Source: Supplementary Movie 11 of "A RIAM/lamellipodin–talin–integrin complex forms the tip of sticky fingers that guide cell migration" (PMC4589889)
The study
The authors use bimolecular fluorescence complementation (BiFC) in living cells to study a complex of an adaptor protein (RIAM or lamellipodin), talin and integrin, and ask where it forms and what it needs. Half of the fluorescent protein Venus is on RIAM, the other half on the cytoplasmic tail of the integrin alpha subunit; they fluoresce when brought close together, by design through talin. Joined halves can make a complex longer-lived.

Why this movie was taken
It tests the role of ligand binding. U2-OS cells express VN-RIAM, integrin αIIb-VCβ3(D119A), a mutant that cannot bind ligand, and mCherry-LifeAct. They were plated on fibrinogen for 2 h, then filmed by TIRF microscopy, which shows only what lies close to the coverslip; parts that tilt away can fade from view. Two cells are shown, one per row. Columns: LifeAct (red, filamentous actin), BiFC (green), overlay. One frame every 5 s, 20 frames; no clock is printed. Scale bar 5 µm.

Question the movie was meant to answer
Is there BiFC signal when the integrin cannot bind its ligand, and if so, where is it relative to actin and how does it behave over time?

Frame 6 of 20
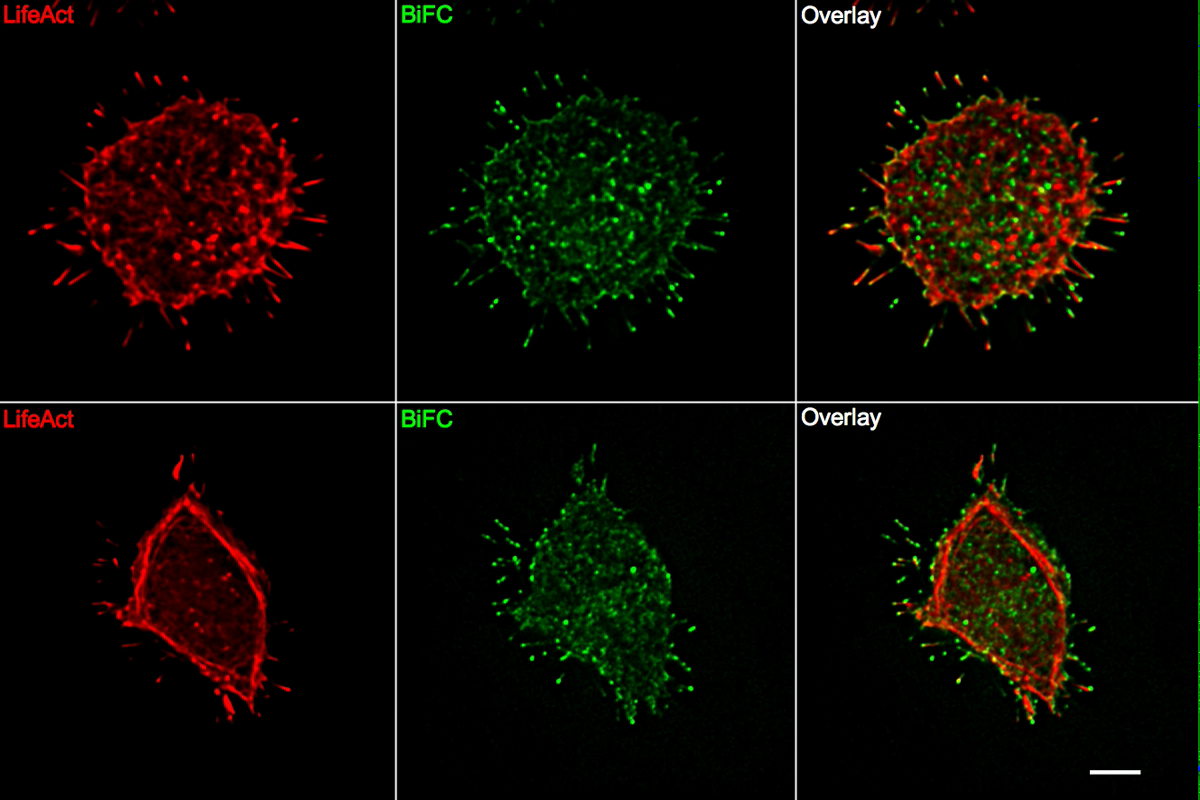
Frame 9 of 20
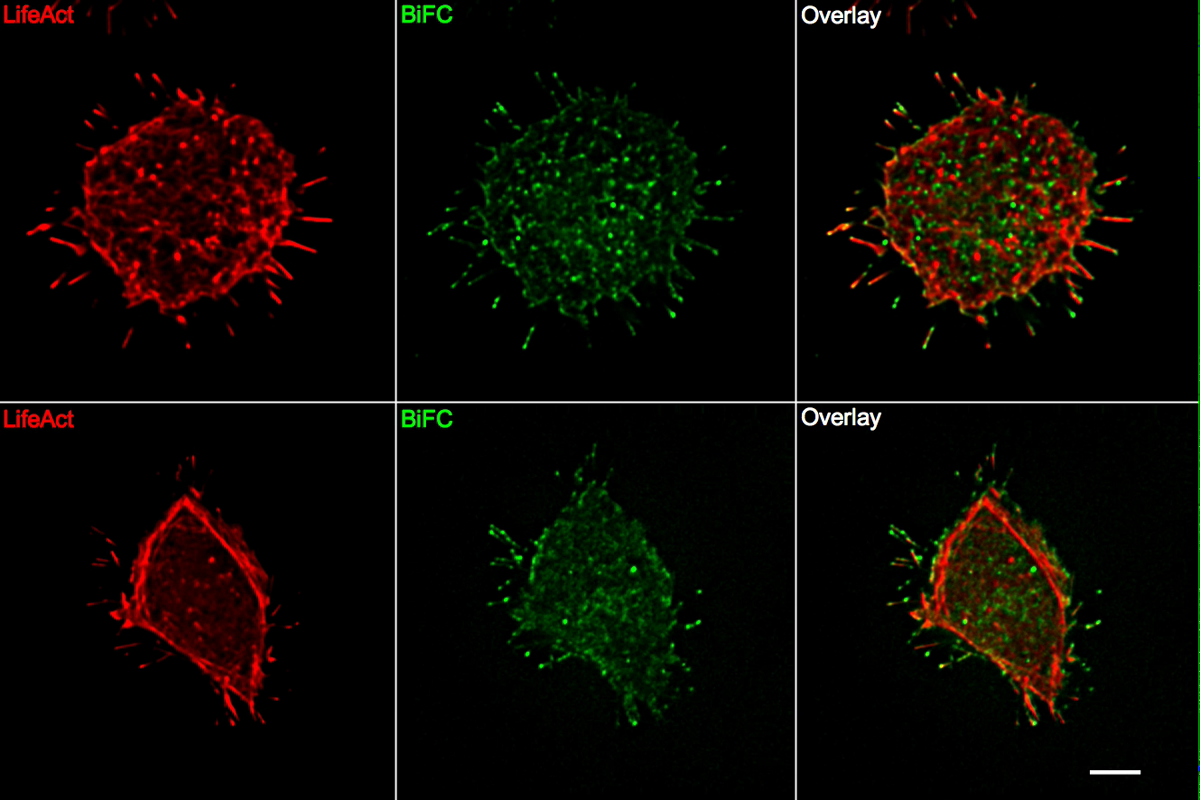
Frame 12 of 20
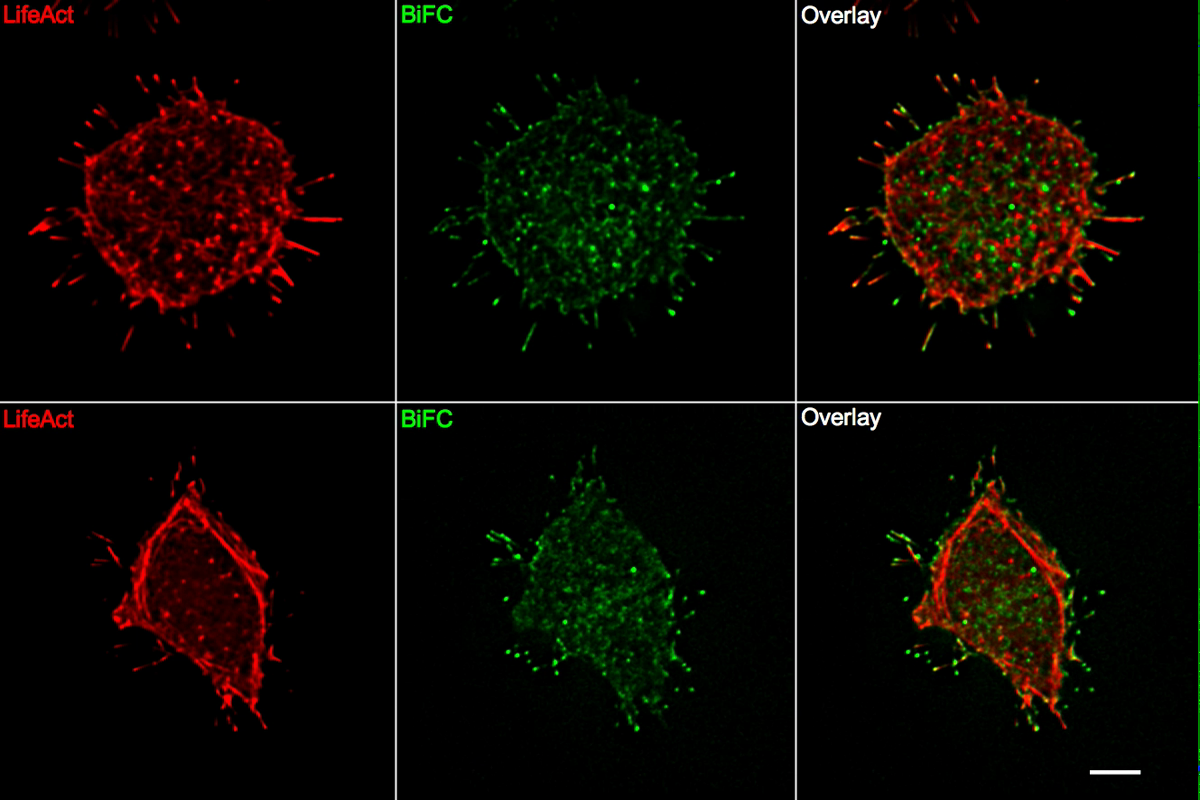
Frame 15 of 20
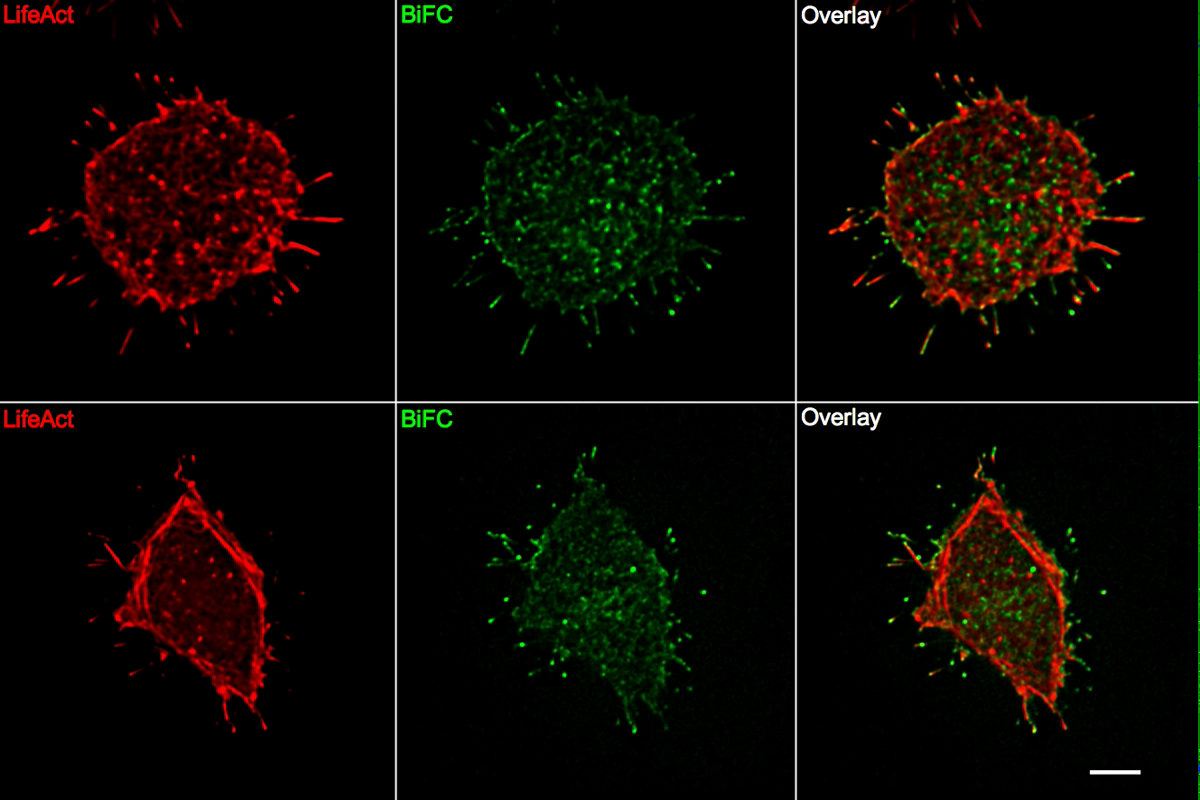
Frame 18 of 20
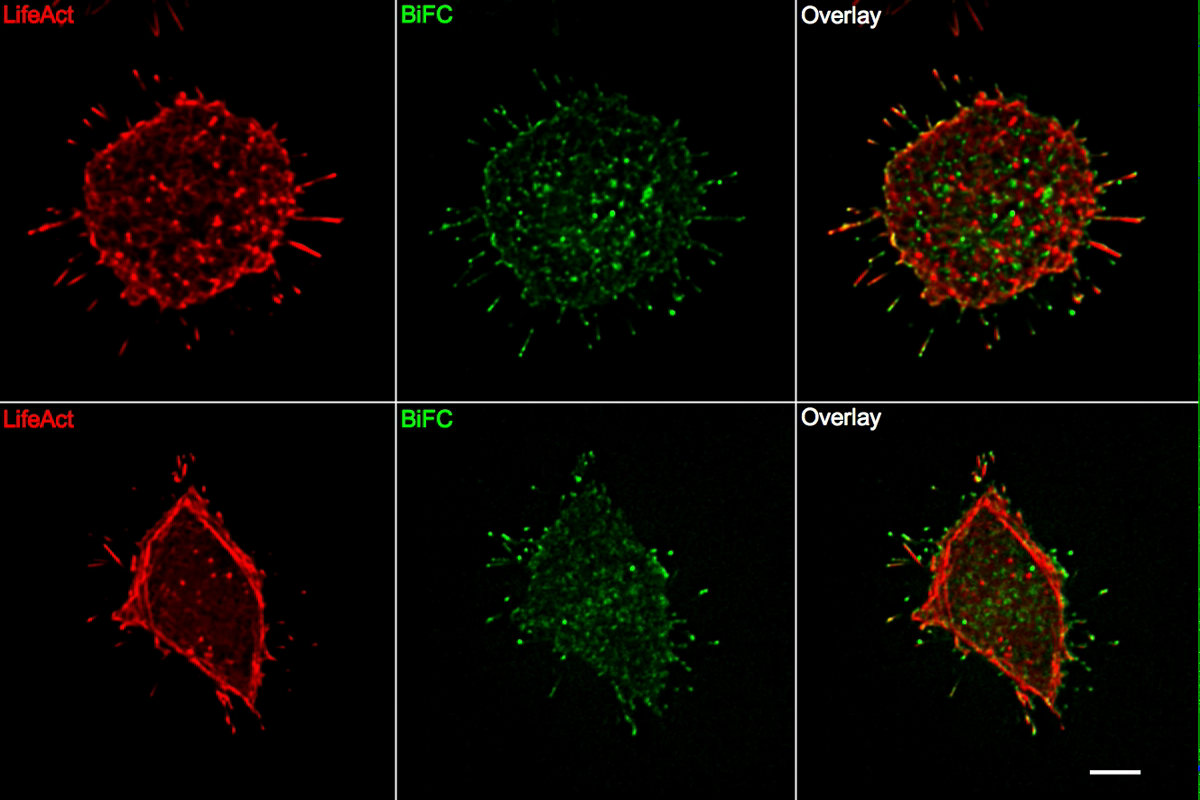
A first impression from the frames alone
The RIAM-integrin tip signal stays in place after the actin shaft behind it has gone from view. Seen: the finger loses LifeAct from its base outward until almost only a BiFC spot is left near the old tip position. Established: lifting a finger out of the TIRF field should dim both signals, and a retracting tip should move inward. Inference: the tip membrane may stay attached, perhaps through endogenous integrins, as a filament-poor remnant from which a shaft could regrow. The complex would then be held by membrane or a tip scaffold rather than by a full actin bundle, even though this integrin cannot grip fibrinogen. The base may still have lifted while the tip stayed down, and joined Venus halves may outlive the true complex.

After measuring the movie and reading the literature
Adhesion-complex spot outlasts visible actin in one finger
In one thin cell finger (the only one of five measured) the visible actin vanishes from the base outward within about 30 seconds while a spot marking an adhesion-protein complex stays near the old tip to the end of the movie, but whether the actin was lost or merely tilted out of the thin imaged layer cannot be told.

One finger in one movie behaves as the first reader described; four other tips followed in the same cell do not. The test that would decide the mechanism, a membrane marker with a 3D stack, is absent, and repetition in other movies could not be tested.

The upper cell does not spread, because its tagged integrin cannot bind fibrinogen, and touches the coverslip with thin fingers that often look cut off from the body. In the focal finger, LifeAct shortens from about 4 µm to a dot between frames 10 and 16. The base goes first and the outer end stays put. A BiFC spot near the old tip persists to the last frame. In frames 16-20 tip LifeAct is 3-16% of its frame 12 value and BiFC 63-77%; the four control tips keep at least 40% of their LifeAct. LifeAct is not bleaching overall.

Several measurements limit the claim. The spot slides about 0.8 µm inward and comes back about 0.5 µm. Weak LifeAct travels with it. BiFC along the shaft vanishes with the actin, even in a stretched display. No shaft regrows.

The ordinary account is geometry: the base lifts from the evanescent field while the tip stays down. It fits the joint loss of both colours along the shaft, loss of a shared junction just before, and the authors' warning that filopodia here lie at varying angles to the TIRF plane. Its weakness is quantitative. Pure tilt around a grounded tip should keep about a third of peak LifeAct; 7-24% is seen. A clipped black level of 33-97 grey values would close the gap, and the images were deconvolved with a background of exactly zero. So the gap is suggestive, not proof.

Real filament loss remains possible. On a neighbouring shaft BiFC stayed while LifeAct was faint for frames 9-15, then LifeAct returned; in a lower finger BiFC outreached the shrinking LifeAct. Different display floors could give the same picture. That endogenous integrins hold the tip is untested, and joined Venus halves may outlive the native complex.

The paper reports tip BiFC and the TIRF caveat, not this event. Actin-free tethers with tip receptors thought to remain are known after pulling or formin inhibition (PMC6689027). What is left is a possible spontaneous case with a ligand-blind integrin: a modest lead.

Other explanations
1. Real filament loss leaving a filament-poor membrane tip (about 30%). For: tip LifeAct falls beyond the tilt model while BiFC holds. On one stretch of the neighbouring finger's shaft, LifeAct averages 4-16 in frames 9-15 while BiFC averages 21-57; LifeAct then returns to 37-88 in frames 16-20, so BiFC can stay in the field where LifeAct is faint. In one lower finger BiFC extends past a shrinking LifeAct base, frames 16-20. Against: no membrane marker, no BiFC on the focal shaft, residual tip LifeAct, unknown display floor; different channel floors could give the neighbour result.
2. Filaments present but poorly seen by LifeAct, e.g. cofilin-decorated (about 5%). For: PMC9068697 shows cofilin-rich bases and LifeAct-rich tips in neurons. Against: other cell type, no cofilin label, shaft BiFC lost too.
3. Detached fragment, vesicle or other body (about 10%). For: round green spots without LifeAct move or persist nearby. Against: continuous with the finger tip from frame 11, and weak LifeAct moves with it.
Bleaching or drift: <2%; LifeAct mean flat, neighbour tips hold position.
Under any of these, joined Venus halves may outlive the native complex; not testable here.

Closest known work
PMC6689027 (opened): nearest. Pulling on filopodia tips gave membrane tethers lacking F-actin; after formin inhibition actin left the tip while a fibronectin bead stayed attached by a tether, and the authors suggest integrin receptors stay with the tether at the tip. Same: tip attachment outlasting tip actin. Left as new: a spontaneous single event without pulling or drug, reported by RIAM-integrin BiFC with an integrin that cannot bind ligand.
PMC9068697 (opened): cofilin-rich bases, LifeAct-rich tips, kinking near the base; neurons, no integrin readout.
PMC11527427 (opened): model in which some tip myosin X is detached from actin but possibly membrane-associated; no such event followed.
PMC5651867 (opened): tip myosin X, retraction and second extension; no actin-free tip in the passages read.
PMC8456781 (opened): talin and myosin X activate tip integrins; no actin-loss event in the passages read.
PMC4589889 (source, opened).

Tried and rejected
Automatic census and first event search: the body mask swallowed many fingers including the focal one, so dropped. With a stricter mask, LifeAct-loss/BiFC-kept events were 10 of 63 (upper) and 7 of 41 (lower) eligible tracks, the converse 1 of 40 and 0 of 25; these were not checked one by one, include edge spots, and the detector misses the focal case, so they support no claim. The same search in Movies 1, 2, 8 and 10: 0 events, 14 eligible tracks, many fingers masked; not a valid negative. The five-tip comparison is the hand-chosen replacement and found no second case. Bleaching and drift rejected.

